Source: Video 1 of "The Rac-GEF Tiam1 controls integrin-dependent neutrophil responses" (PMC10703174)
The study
The authors compare primary bone-marrow neutrophils from control mice and mice lacking Tiam1, testing adhesion, shape, migration, the cytoskeleton and antibacterial responses.

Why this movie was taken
To follow F-actin in live neutrophils on the integrin ligand ICAM1 with the chemoattractant fMLP (0.75 µM, uniform, no gradient). Cells were primed with GM-CSF and TNFα. Both genotypes express RubyLifeact, an F-actin reporter (red, top row). Control cells were also stained with CellTracker (purple, bottom row) and mixed 1:1 with unstained Tiam1–/– cells in one well, so purple only identifies genotype: purple-positive is control, purple-negative is Tiam1–/–. Left: field labelled Control; right: field labelled Tiam1–/–, where purple-positive control cells can also appear. Widefield, 100× objective, one frame per 10 s; printed clock 0 to 640 s. Scale bar length not given.

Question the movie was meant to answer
Where is F-actin in each cell, how do its distribution and the cell's shape and position change over time, and do the genotypes differ?

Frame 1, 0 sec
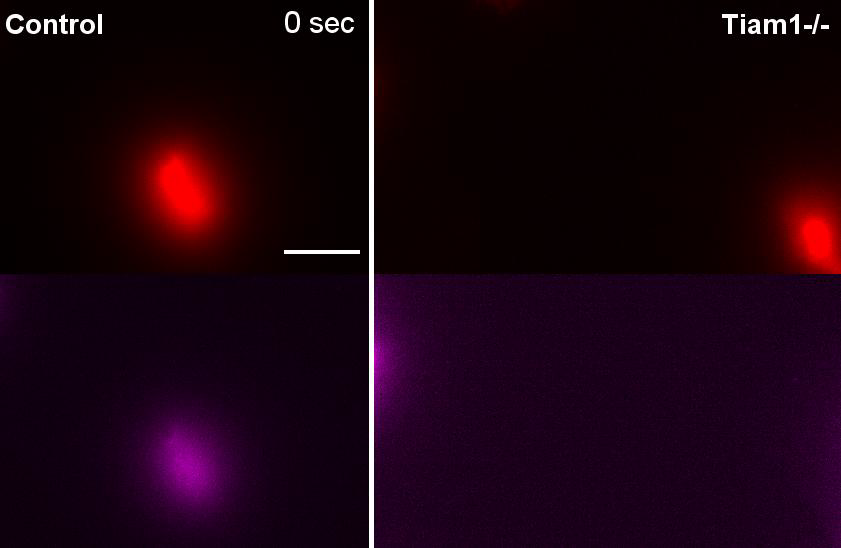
Neutrophils crawl by coupling actin assembly to integrin grip. fMLP binds a G-protein-coupled receptor, and downstream Rac-GEFs load Rac with GTP, so Arp2/3-driven branched actin pushes out a leading edge while RhoA and myosin contract the rear. GM-CSF and TNFα priming heightens these responses, and β2 integrins such as LFA-1 and Mac-1 bind ICAM1. Because fMLP is uniform here, each cell must choose its own front. The experiment asks whether losing Tiam1, one of several Rac-GEFs in neutrophils, changes where F-actin builds up and how the cell changes shape and moves.

At the start, the control neutrophil, identified by its CellTracker, is probably only just touching down. It appears as a small, blurred oval wrapped in haze in both signals, as expected of a thick cell mostly above the focal plane that has not yet flattened. Its slight taper is therefore weak evidence for polarity, and neither a front nor a cortical F-actin rim can be assigned. In the Tiam1–/– field, a compact, Lifeact-bright cell, also hazy, lies partly cut off by the field's border. It lacks a matching CellTracker body, so it is probably Tiam1–/–, although faint signal at that border leaves some doubt. A CellTracker-positive control cell sits at the opposite border. One frame cannot show migration or a genotype difference.

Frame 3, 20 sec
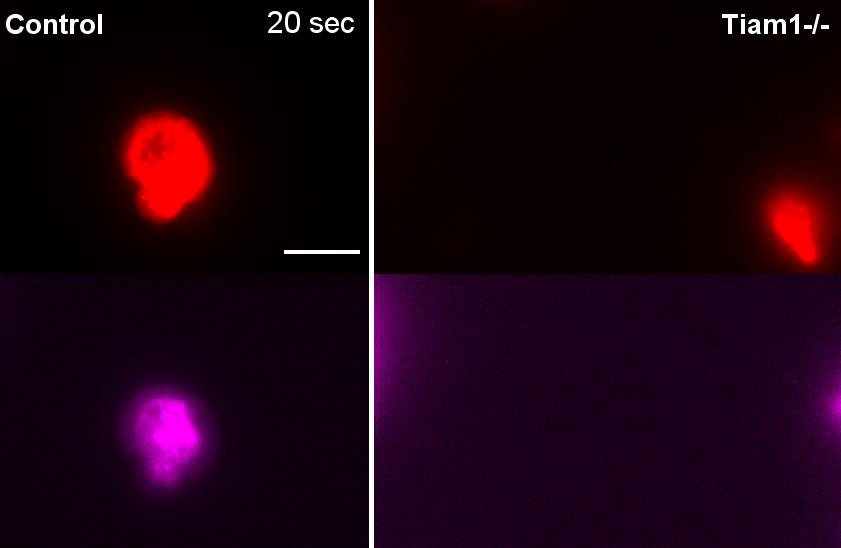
The control neutrophil is landing and starting to spread. At 10 s it is still a smooth block, and most of the widening comes between 10 and 20 s, when its hazy outline becomes a sharp, ruffled edge. Lifeact and CellTracker brighten together; a cytoplasmic dye cannot build up in 20 s, so the cell is mainly coming down into focus, and the brighter Lifeact does not by itself show more F-actin. The cell spreads farthest at one end and leaves a narrower lobe at the other, an asymmetry that is not yet a stable front and rear. CellTracker stays concentrated centrally while Lifeact reaches farther out at the broad end, as expected of a thin, actin-rich lamella. Probably Rac-driven Arp2/3 assembly pushes this margin out while β2 integrins grip ICAM1.

The Tiam1–/– neutrophil also polarises: it extends a pointed protrusion at 10 s, then advances inward with a broader front and tapered rear. It still has no CellTracker body; the strengthening border signal lies elsewhere, probably from another control cell, which largely removes the earlier genotype doubt. So Tiam1 is not strictly required for this early protrusion and movement, though this cell spreads less than the control; one pair cannot establish a genotype difference.

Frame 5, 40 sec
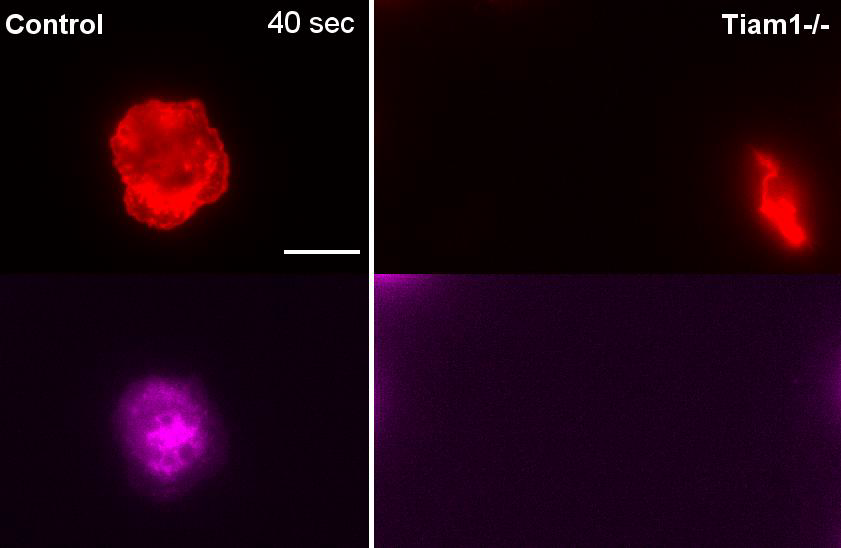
The control neutrophil is flattening against the substrate in nearly all directions, so it has no single front. Most of the expansion comes by 30 s, and the margin then turns from smooth to scalloped, with folded ruffles along one side. The former narrow lobe widens into the sheet but keeps dense Lifeact. Probably, uniform fMLP drives Rac–Arp2/3 actin assembly around the margin while β2 integrins hold the cell down; in other imaging of spreading neutrophils, Rac activity is highest around the periphery (PMC10293741). A thin F-actin rim and scattered puncta now stand out from a dimmer interior, partly because a thinner cell gives less out-of-focus haze, so dimming need not mean actin loss. CellTracker shows round gaps, perhaps vacuoles or nuclear lobes excluding dye.

The CellTracker-negative Tiam1–/– neutrophil instead elongates. Between 30 and 40 s it extends a thin, jagged, Lifeact-positive protrusion, while its dense rear moves up only slightly. It can therefore still build protrusive actin without Tiam1, perhaps through other Rac-GEFs such as Dock2, but has not formed a broad sheet.

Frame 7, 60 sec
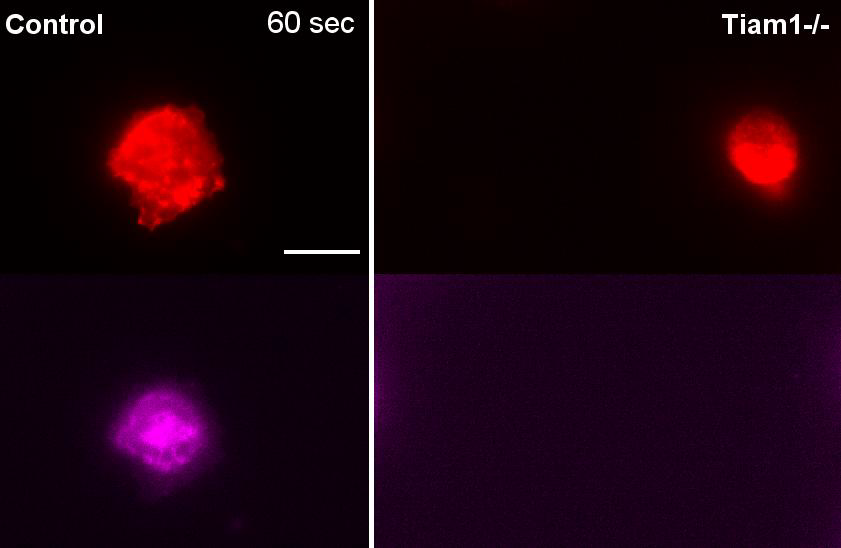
The control neutrophil switches from spreading to partial retraction. By 50 s its scalloped margin has become angular and spiky, and by 60 s the cell covers less area, with an indentation cutting into one side and leaving a narrow, Lifeact-rich projection. The spikes are probably retraction fibres or edge points still gripping ICAM1 while the membrane between them withdraws, perhaps through myosin contraction or reduced Rac-driven assembly. The rim gives way to bright puncta and a hazier interior as CellTracker draws inward, consistent with a thicker cell. The cell hardly travels, so no stable front is evident.

The Tiam1–/– neutrophil does travel: its jagged protrusion broadens by 50 s, then its rear catches up and the cell becomes a rounded body with a short trailing remnant. Lifeact is sharply weaker in the leading half than in the rear. That could be an actin-rich contractile rear, but the blurred outline suggests thickness or partial lifting may contribute. Protrusion and rear retraction are therefore coupled without Tiam1 in this cell.

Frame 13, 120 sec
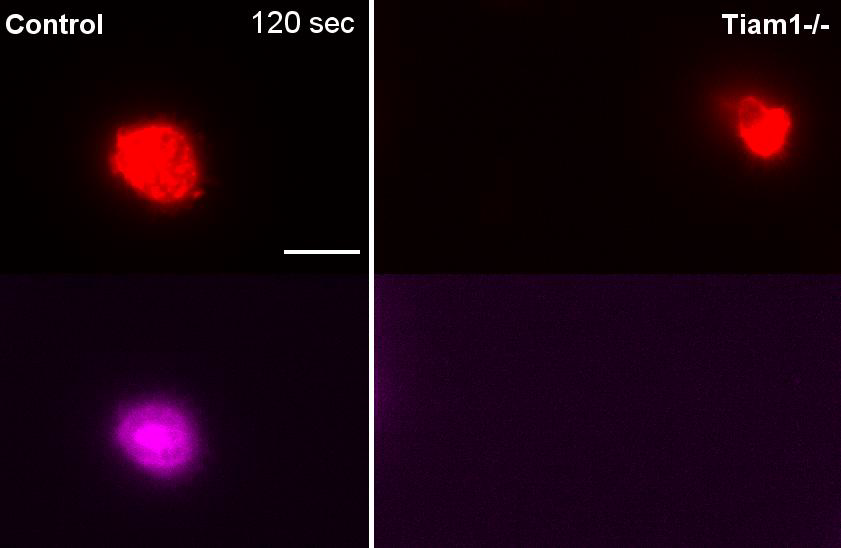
The control neutrophil completes its retraction almost in place. A thin, dim Lifeact skirt, edged with bright puncta at its tips, is left behind on one side from 70 s and withdraws by about 110 s. Such a remnant with bright tips is expected where residual adhesions hold membrane after the thicker body has pulled back. On the opposite side the body briefly draws out to a point at 90 to 100 s, then rounds up again, so this attempted front fails. By 120 s the cell is compact and mottled, with small edge puncta. CellTracker condenses into the same outline, so the stronger, hazier Lifeact probably reflects cell thickening at least as much as new actin assembly. Contraction and adhesion release now seem to outweigh protrusion.

The Tiam1–/– neutrophil instead runs another crawling cycle. It flattens by 90 s into a squared sheet with Lifeact puncta and a dense rear rim, so it can form a small broad sheet after all, though less extensive than the control's. Two front corners then push out around a notch, and only afterwards does the rear pull in, from 100 to 120 s. Lifeact is again dense behind, while one front lobe keeps a rim around a dimmer interior; this could be a ruffle or a bleb, and haze beyond it suggests a protrusion lifted off ICAM1.

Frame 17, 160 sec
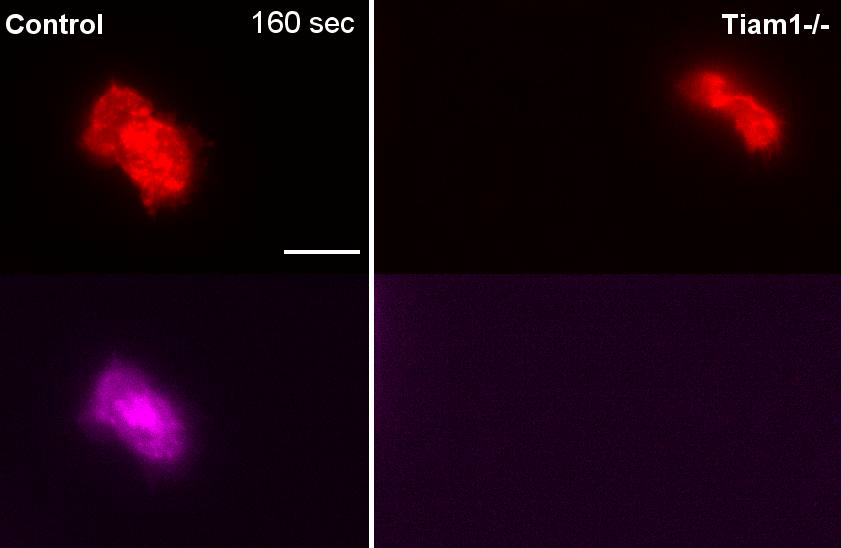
The control neutrophil breaks symmetry and forms a front that has now lasted about 30 s. A Lifeact-positive knob appears at one edge by 130 s, swells into a rounded lobe by 140 s, then widens and turns angular by 160 s as the body narrows and a spiky tail forms opposite. CellTracker enters the lobe but stays strongest in the body, so cytoplasm follows into a thinner protrusion, which may partly explain its dimmer Lifeact. The smooth early lobe could be a pressure-driven bleb that later gains actin, or Rac–Arp2/3-driven protrusion from the outset. The rear has barely advanced.

The Tiam1–/– neutrophil pushes out a thin process by 130 s that thickens into a forward lobe, leaving a dumbbell shape with a narrow waist. The rear stays nearly in place and loses its dense Lifeact while the front gains signal, through actin redistribution, thinning of the rear, or both. The blurred front is probably still partly off the ICAM1. Both genotypes now extend a front ahead of a lagging rear, but the mutant's is narrower.

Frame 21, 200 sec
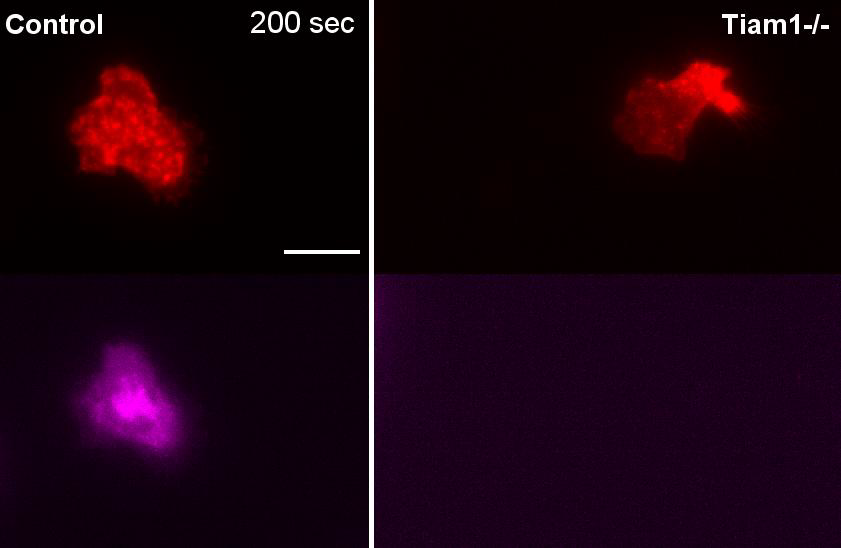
The Tiam1–/– neutrophil resolves its dumbbell into a clear front and contracting rear. By 170 s the forward lobe swells and the rear compacts into a dense Lifeact knob, which moves up behind it, trailing retraction fibres that probably mark lingering grip on ICAM1. From 180 s the lobe extends sideways, so the cell turns, and by 200 s its faint, blurred margin has become a sharp, angular sheet with scattered puncta. The raised front has probably settled onto the ligand and spread, so my description of a narrow mutant front no longer holds. Dim Lifeact there largely fits a thin sheet; the saturated neck and rear suggest contractile, actin-rich cortex, but also thicker cytoplasm.

The control neutrophil instead divides its front into two lobes by 180 s, perhaps competing sites of Rac activity under uniform fMLP, and partly fills the gap between them by 200 s. Its spiky rear advances only slightly, and Lifeact becomes strongly punctate. Here the mutant is the more clearly polarised cell.

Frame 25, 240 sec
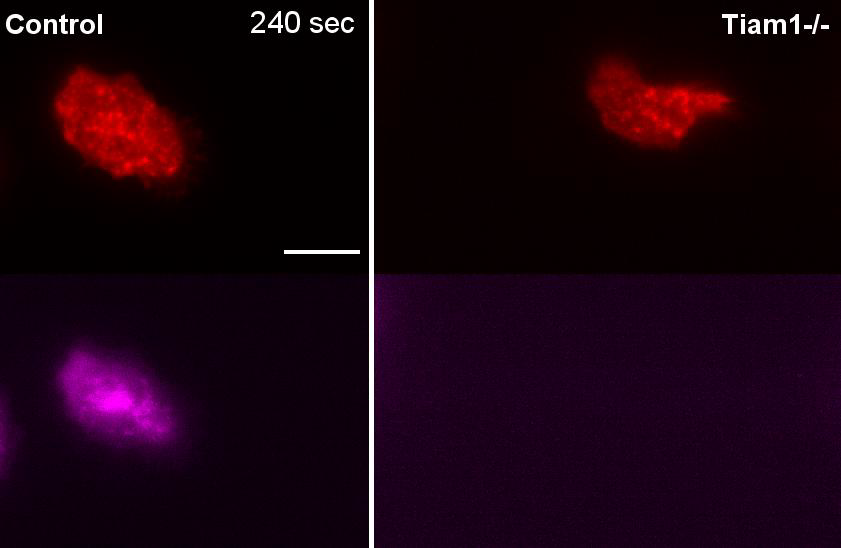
The Tiam1–/– neutrophil empties its dense rear into its front, then turns again. Its saturated neck compacts into a knob by 210 to 220 s, then disperses, leaving a dimmer tapered tail whose tip has moved little. Meanwhile the thin sheet gains Lifeact puncta and haze. Rear contraction is probably driving cytoplasm and actin forward while residual adhesions hold the tail; thickness could explain much of the transfer. From 220 s a smooth lobe swells on the side opposite the previous turn, perhaps a bleb or a new Rac-driven protrusion. Its blurred edge at 240 s suggests that it is raised off the ICAM1.

The control neutrophil resolves its competing lobes into one broad front. A new bulge between them expands from 220 s while the older lobes shrink back into the body, giving an elongated cell by 240 s. Lifeact remains punctate throughout, and the spiky rear barely advances. Polarity is now clear in both cells, so the mutant's earlier advantage was transient.

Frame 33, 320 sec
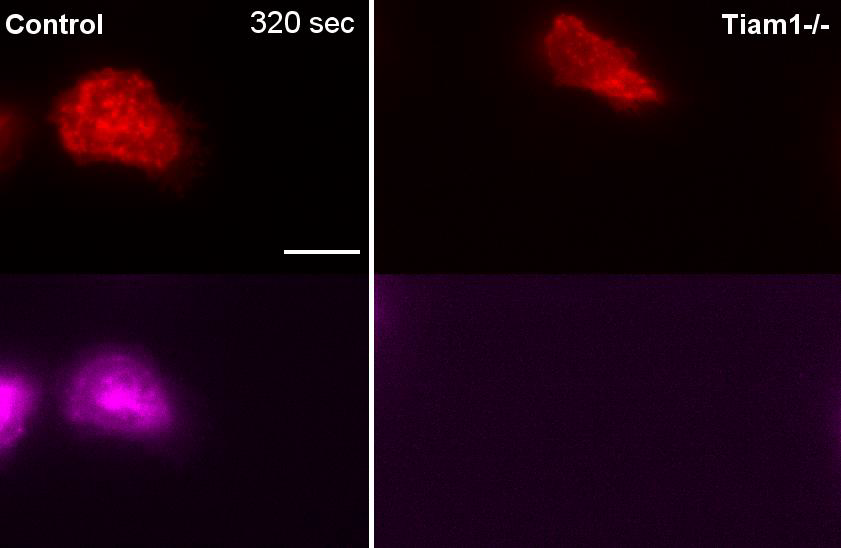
The Tiam1–/– neutrophil completes another crawling cycle, and this time its tail clearly comes forward. By 270 s the raised lobe has become a broad, dim front joined by a neck to a saturated, Lifeact-dense rear. The front flattens into an angular sheet with puncta by 280 to 290 s, while the rear compacts, trailing fine retraction fibres. By 310 s the dense rear has dispersed and the cell is a tapered wedge. The repeated sequence suggests that myosin contraction squeezes cytoplasm and cortical actin forward once the front grips ICAM1, though rear thickening and thinning also change Lifeact brightness.

The control neutrophil narrows its front and extends it slightly by 280 s, then withdraws it by 310 s and becomes rounder, bulging sideways. The front I called clear was therefore temporary. Its spiky rear stays anchored, probably by persistent adhesion. A second CellTracker-positive cell approaches without visible contact, so its influence is uncertain. In this pair, the mutant travels farther.

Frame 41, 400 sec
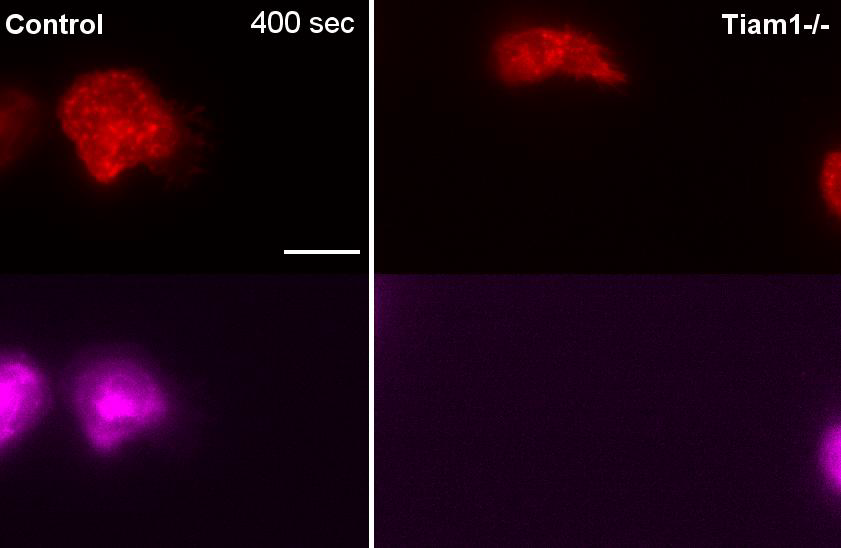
The Tiam1–/– neutrophil pulls in its rear and then extends a new front. By 350 to 370 s it narrows into a dim forward process and a dense, Lifeact-rich rear; over this stretch the tail comes up by about half a scale-bar length, farther than the front advances, so the cell shortens. The rear then disperses while the tail tip stays put, and the front widens and pushes on, so by 400 s the cell is long again and bent, with a broader front and a tapered tail. Probably contraction again drives cytoplasm and cortical actin forward, although changing thickness also affects Lifeact brightness. Retraction and extension thus alternate as it turns.

The control neutrophil stays rounded until about 370 s, then pushes a blunt lobe from its flank, roughly at right angles to its spiky rear. Puncta mark the lobe, and CellTracker enters it. Under uniform fMLP, Rac activity has probably found another site, but retraction fibres persist at the rear and the body barely travels.

A CellTracker-positive control cell enters the mutant field by 350 s. Its smooth, dim Lifeact becomes sharper and punctate by 400 s, probably as it settles onto ICAM1.

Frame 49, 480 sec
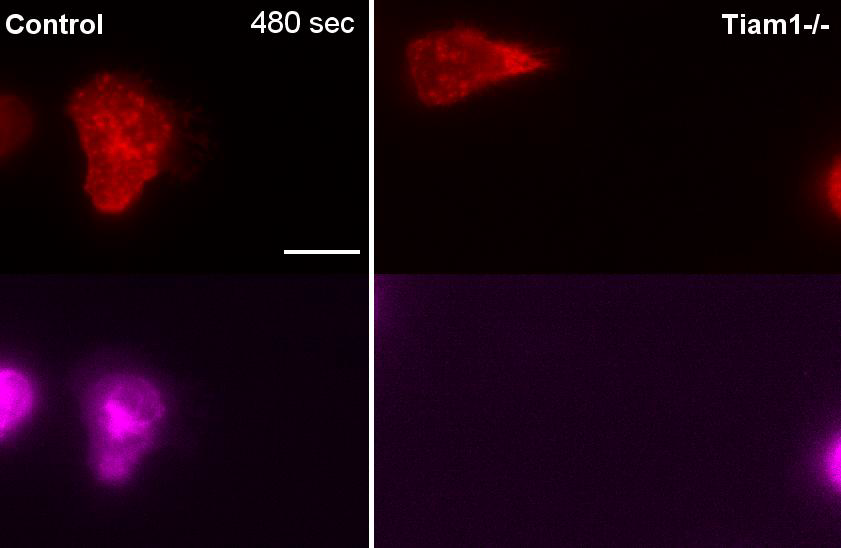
The Tiam1–/– neutrophil runs another crawling cycle, and this time its tail keeps pace with its front, carrying the whole cell forward by about one scale-bar length. From 410 to 440 s the front swells into a broad lobe, partly blurred and probably raised, while the rear narrows into a dense Lifeact tail. By 470 s the front is an angular, punctate sheet and the bent cell has straightened. The tail then dims as the cell becomes a wedge, again consistent with contraction and rear emptying. Without Tiam1, this cell still coordinates protrusion, grip and release.

The control neutrophil keeps its flank lobe, extending it by about 0.4 of a scale-bar length as the body behind it narrows; the far end of the body hardly follows. CellTracker fills the lobe, leaving rounded pale areas in the body, perhaps nuclear lobes or vacuoles. Retraction fibres persist almost in place, so lingering adhesion may limit travel.

The control cell in the mutant field becomes smooth and hazy again and partly withdraws, so the settling I inferred at 400 s did not last.

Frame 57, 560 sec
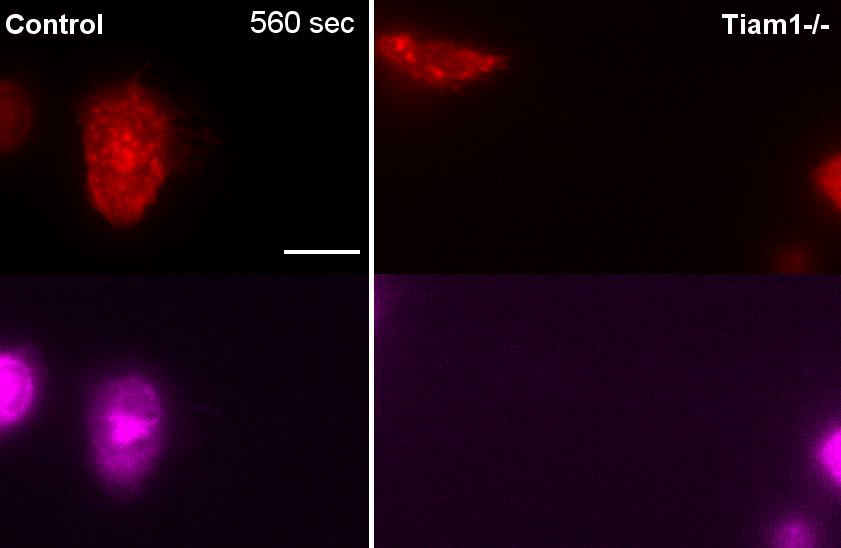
The Tiam1–/– neutrophil keeps crawling, but the order changes: the tail moves first. Up to 510 s its broad front shrinks and blurs without advancing while the tail pulls up, probably because contraction and release briefly outpace protrusion. From 520 s the front narrows and pushes ahead, reaching the field border by 550 s as a Lifeact-dense knob. A dense rear patch at 530 s disperses by 560 s, and the jagged tail suggests lingering grip. Persistence therefore does not require Tiam1 in this cell, although the border now hides its full front. Faint border CellTracker was there before it arrived, so it probably belongs to a neighbour.

The control neutrophil extends its lobe into a narrow process by 510 to 520 s, then the process broadens and merges into a compact oval by 560 s. The body shifts only slightly toward it, still tethered by retraction fibres, so this front again yields little travel.

In the mutant field, the border control cell now points inward, and a second, blurred control cell enters.

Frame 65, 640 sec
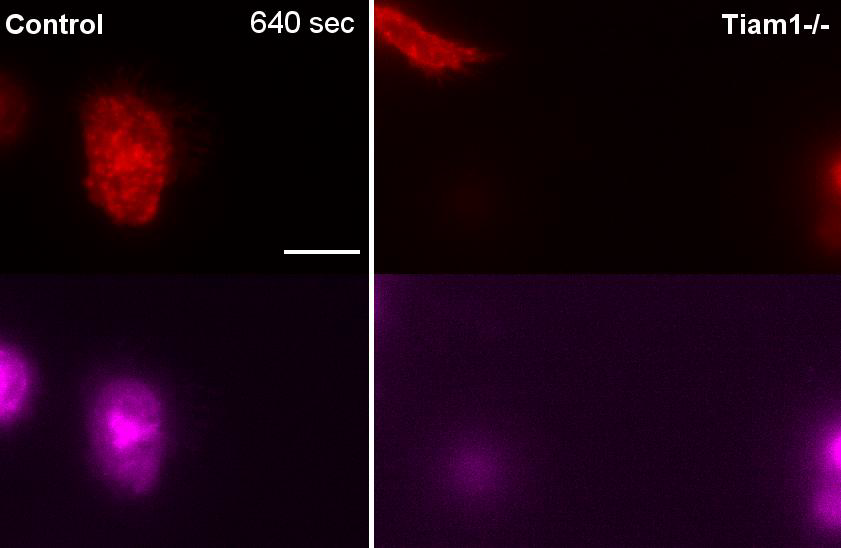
The control neutrophil keeps probing without travelling. From 590 to 600 s its flank bulges toward the neighbouring control cell, then draws back by 640 s, leaving a blunter lobe and almost no net movement. Lifeact stays punctate across the body, CellTracker stays concentrated centrally beside rounded pale areas, and retraction fibres persist. Brief Rac-driven protrusion is probably being cancelled by contraction while old adhesions hold.

The Tiam1–/– neutrophil turns as it leaves. Its dense front knob broadens by 590 s, then swings outward across the field corner, while the body slants into a punctate, tapered shape. The jagged tail follows only slightly, late, probably restrained by residual grip.

In the mutant field, the border control cell withdraws as the second one closes up beside it. A blurred CellTracker-positive cell with barely any Lifeact begins to appear at about 620 s, probably still above the ICAM1.

Tiam1 was thus dispensable for polarised crawling in this cell, but one pair cannot show that its loss increases travel.

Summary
Crawling neutrophils couple actin-driven protrusion, β2-integrin grip on ICAM1 and rear contraction. Under uniform fMLP, both main cells chose their own fronts. The control landed, spread in nearly all directions by 40 s, with a Lifeact rim and puncta, then retracted almost in place by 120 s. It later formed a front (130–160 s), split it into two lobes (180–200 s), merged these into one (240 s), withdrew it (310 s), and probed from its flank from about 370 s. Retraction fibres persisted. It moved at most about 1.3 scale-bar lengths from its landing position, by 280 s, and ended about 0.9 away.

The Tiam1–/– cell polarised from 10 s and ended roughly 5.7 scale-bar lengths from its start, over a path of about 6.5, turning several times before partly leaving the field by 640 s. It repeatedly extended a dim, often blurred front that flattened into an angular, punctate sheet, while a Lifeact-dense rear compacted and then emptied forward. Probably Rac-driven assembly and myosin contraction alternated in dominance, but neither was measured.

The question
Partly answered. Lifeact in the control marks a rim and puncta during spreading (40 s), then puncta across the cell (200, 400, 640 s). In the Tiam1–/– cell it alternates between a dense rear or neck (60, 200 s) and more even puncta with a tapered tail (400, 640 s). Shape and position differ clearly: the control probes nearly in place, while the mutant crawls away. Whether genotype causes this is unanswered: each genotype has one well-followed cell, and only controls carry CellTracker dye. In the companion pRGD movie the order reverses, the control moving about 2.5 of that movie's scale bars and the mutant about one over the same 40 frames, so surface or cell-to-cell variation may matter. Widefield haze, saturation, changing thickness and a slow loss of Lifeact signal prevent comparison of F-actin amounts. Tiam1 was dispensable for polarised crawling in this cell. In other work Tiam1 was also dispensable for initial spreading on ICAM1 with fMLP, with normal Rac activity, while Dock2 was needed for polarity (PMC10293741); the legend of this paper's own Rac-FRET movie instead says that Tiam1 limits Rac on ICAM1. Either way, losing Tiam1 need not mean weaker Rac drive.

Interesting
First, the mutant's rear Lifeact repeatedly condenses and disperses (dense near 60, 120, 180, 280 and 370 s), suggesting pulsed contraction. The cycling is clear; its cause is a guess, and thickness contributes. TIRF or confocal imaging with a myosin reporter and ROCK inhibition, in many cells of both genotypes, could test it.

Second, the control's retraction fibres stay almost fixed from about 160 s while its fronts come and go, so failed adhesion release, rather than failed protrusion, may limit travel. In neutrophils lacking filamin A, protrusion is normal but rear retraction fails and adhesiveness rises (PMC3808352), so such a split is possible. I am moderately confident of the association but not its cause. Active-integrin imaging, and lower ICAM1 density or partial β2 blockade, could test whether release restores movement and whether Tiam1 affects it.

Third, mutant fronts often look smooth and blurred before becoming sharp sheets (140–200 and 240–290 s), suggesting raised lobes or blebs that settle and then grip. Confidence is low to moderate, because focus could mimic this. Fast three-dimensional imaging with membrane and actin markers, plus Arp2/3 inhibition, could separate blebbing from branched-actin protrusion.

